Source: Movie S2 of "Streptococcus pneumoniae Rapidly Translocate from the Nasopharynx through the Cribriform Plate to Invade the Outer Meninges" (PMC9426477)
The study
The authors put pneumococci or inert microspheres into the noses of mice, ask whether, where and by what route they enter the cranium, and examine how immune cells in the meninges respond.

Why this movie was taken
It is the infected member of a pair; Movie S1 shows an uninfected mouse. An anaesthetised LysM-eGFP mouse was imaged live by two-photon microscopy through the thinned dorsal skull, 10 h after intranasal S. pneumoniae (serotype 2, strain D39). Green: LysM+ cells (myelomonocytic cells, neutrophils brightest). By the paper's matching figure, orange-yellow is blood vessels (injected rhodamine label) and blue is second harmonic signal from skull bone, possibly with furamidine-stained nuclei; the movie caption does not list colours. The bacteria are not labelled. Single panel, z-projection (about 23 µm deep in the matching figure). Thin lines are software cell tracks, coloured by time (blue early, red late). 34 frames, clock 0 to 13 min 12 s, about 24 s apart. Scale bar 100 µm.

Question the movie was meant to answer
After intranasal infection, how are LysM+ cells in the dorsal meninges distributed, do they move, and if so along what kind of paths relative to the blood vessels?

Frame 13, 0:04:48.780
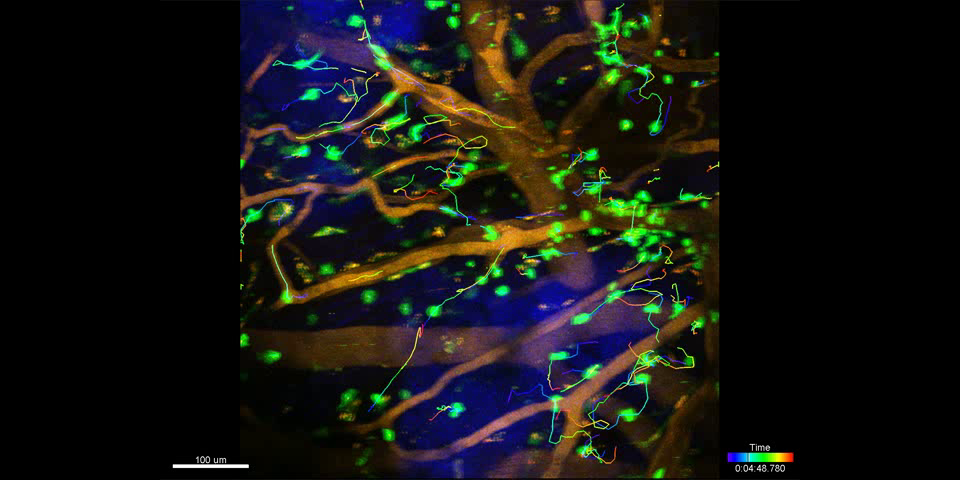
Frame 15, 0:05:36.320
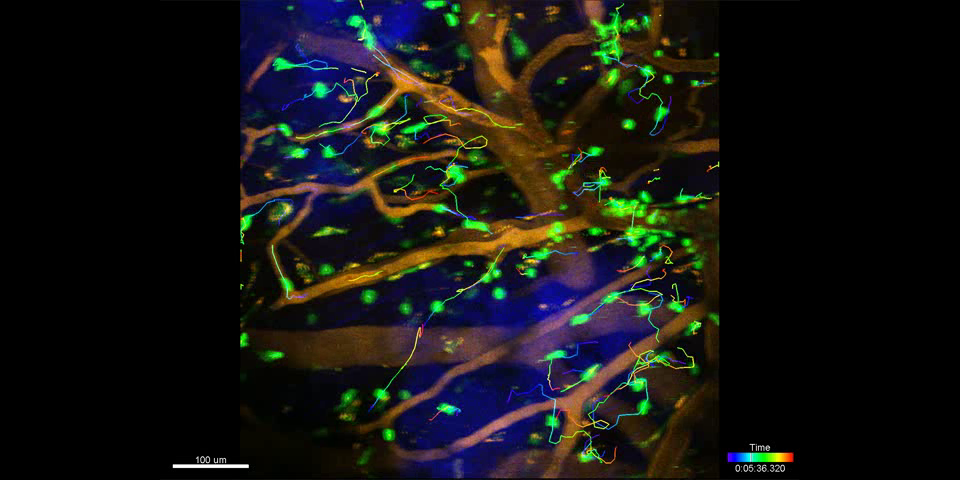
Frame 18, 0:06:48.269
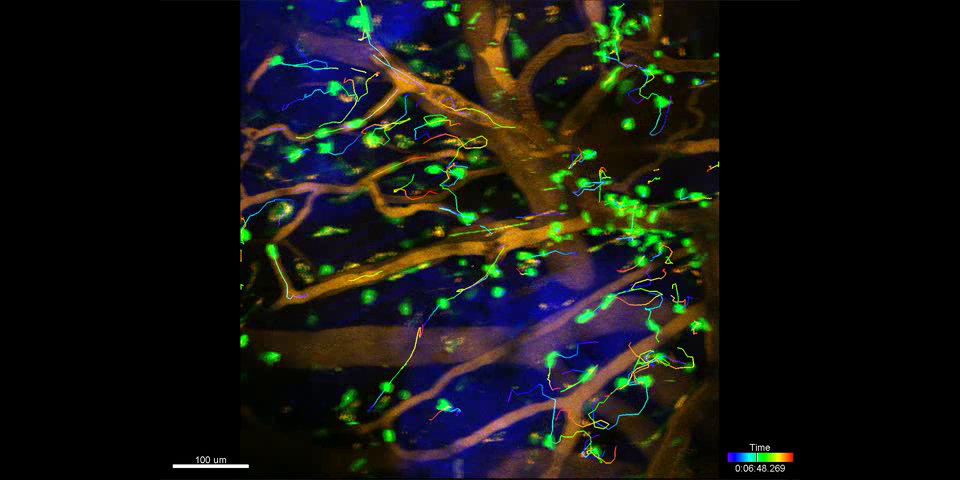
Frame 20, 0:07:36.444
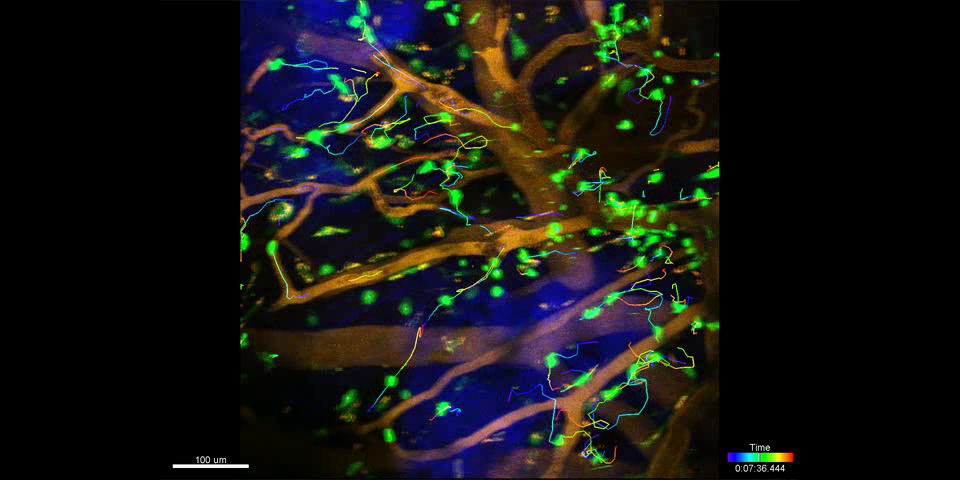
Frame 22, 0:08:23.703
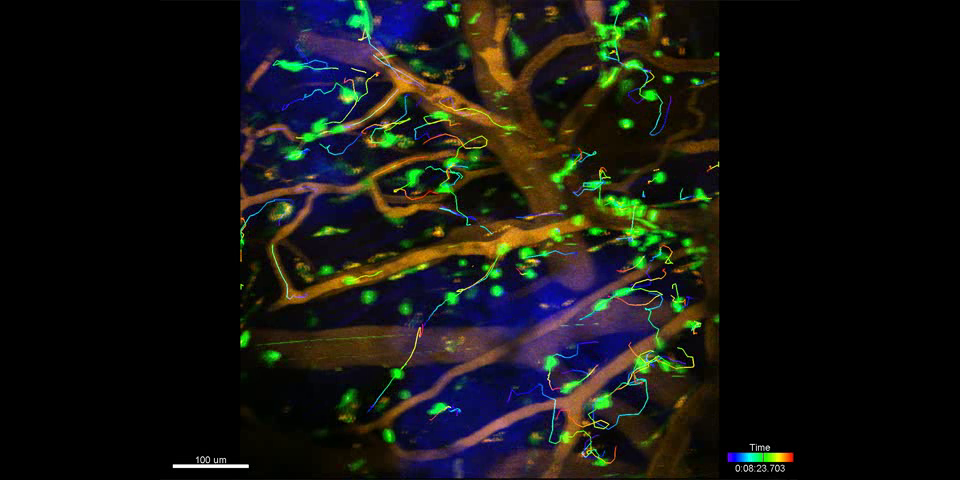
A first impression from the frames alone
One LysM+ cell lingers, climbs a thin vessel, is swept back, re-arrests, then creeps back the way it was swept. Seen: a compact cell sits at the vessel foot until about frame 13, climbs the thin vessel over frames 14-19 and pauses. In frame 21 GFP stretches down the thin vessel and continues as spots into the central vessel. By frame 22 one compact cell lies in the central vessel. It moves further by frame 23, then creeps back at roughly 10 µm/min to frame 34. Inference: if the sweep marks flow direction, both crawling phases ran against flow. Neutrophils are generally not expected to crawl mainly upstream, so this may be a monocyte, a neutrophil in very weak or reversing flow, or an unusual adhesive state. Cell identity across frame 21 is inferred.

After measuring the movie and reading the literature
Immune cell crawls, is swept back, crawls again
Inside a small vessel in the outer brain lining of an infected mouse, one glowing immune cell crept about 100 µm one way, was carried about 200 µm back within about 72 seconds, stuck again, and resumed creeping in its original direction, possibly against the blood flow.

The decisive tests, a red-cell line scan and the separate z-slices, cannot be run on this file, and my substitute for flow direction failed. 'Against the flow' therefore stays an inference.

The event itself is real, in 1 cell. A kymograph round the corner of the two vessels shows one bright trace. The LysM+ cell starts just beyond the corner, drifts slightly away, then creeps to the corner at about 9.5 µm/min and up the thin vessel at about 31 µm/min, pausing at a kink in frames 19-20. In frame 21 the signal becomes eight peaks from the kink, round the corner and into the central vessel, as expected if a cell moved between slices. Compact cells lie further along in frames 22 and 23, about 200 µm from the kink. The cell then creeps back at 11.3±0.6 µm/min to the end. No spare cell sits on the path. The first reader's account needs one correction: the cell did not wait at the foot but was creeping from about frame 6.

At ≥6 µm/s the sweep should be passive and mark flow, and 2 of 2 long creep phases oppose it. Streaks in this lumen keep one tilt in 4 of 4 cases, before and during the second creep. In a second vessel, 3 of 3 slow creeps oppose 2 faster runs, though whether those cells are in the lumen is unproven and the runs are slow for passive transport.

Three results count against. Streak tilt cannot be converted to flow direction without the scan polarity, and calibration on Movie S1 was not significant. A cell at the upper junction of the same thin vessel ran left along the upper vessel, which fits blood moving up the thin vessel at least as well as down. The early drift went with the sweep. I put upstream creep at 65-70%; a brief reversal of flow is the main rival.

The paper plots these paths in Fig. 4C as two separate tracks and mentions cells along the outsides of vessels. In what I read it does not describe the sweep or flow direction.

In print, half of long-crawling neutrophils went against flow on cultured endothelium, a minority did so in cremaster venules, and patrolling monocytes crawl irrespective of flow and detach. Upstream motion therefore does not exclude a neutrophil. What may be new is one meningeal cell taking the same direction again after being swept away. With one cell, no marker and no flow measurement, it is an illustrative case of known behaviour.

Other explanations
1. Usual flow runs the other way and the sweep was a brief reversal, making the creep downstream: about 25-30%. For: scan polarity unknown; the leftward run from the thin vessel's upper junction. Against: widening toward the right; streak tilt the same before and after; a reversal must cover both frames 21 and 22-23.
2. Two or more cells: about 10%. For: merged slices; no trail for the 22-23 jump. Against: disappearance at the kink coincides with the chain; no spare cell on the path.
3. Patrolling monocyte: about 20-25%. For: these crawl independently of flow in microvessels and often detach. Against: bright cell, and neutrophils are brightest in this reporter. No marker.
4. Very weak flow: about 10%. Against: streaks pass the creeping cell in frames 30-31; but brief slowing cannot be excluded.
5. Cell on the outside of the vessel: under 5%, because the fast move follows the lumen round the corner.
6. Drift, splice or overlay artefact: under 2%.

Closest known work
Nearest: PMC10503216 (opened). On cultured endothelium under flow 50% of long-crawling control neutrophils went against flow, dependent on ICAM2. Same: upstream neutrophil crawl. Differs: in vitro, no sweep and return.
PMC4007766 (opened): LysM-EGFP neutrophils in cremaster venules; 87.2% in WT crawl with or across flow, few against; 'discontinuous' means pauses of about 7 min, not detachment.
PMC8485030 (opened): patrolling monocytes crawl regardless of flow and detach, allowing several rounds of scanning. Closest to the whole sequence, other cell type.
PMC10651737 (opened): review; neutrophils mainly need Mac-1 blocked to go upstream.
PMC3603207 (opened): scores percentage of neutrophils crawling along flow.
PMC4038594 (opened): neutrophils crawl on CNS vessel walls after bacterial toxin. PMC4102563 (opened): defines rolling in brain venules as slow motion with flow.
PMC3004223 (monocyte versus neutrophil crawling): not available.
Left as possibly new: one cell in a meningeal vessel taking the same direction again after being swept away.

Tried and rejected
Absolute flow direction from streak tilt: failed (scan polarity unknown; S1 calibration intervals cross zero). Width gradient along the central vessel: noisy, and no steady widening, so only thin versus central width is used. Kymographs of six other vessels and axis-centred ones of three: two upper-left vessels gave usable slow creeps, and the upper 'mid' vessel gave a leftward run that counts against my reading. The swept cell in the thin upper-left vessel merges with another at frames 9-10, so a return could not be followed.

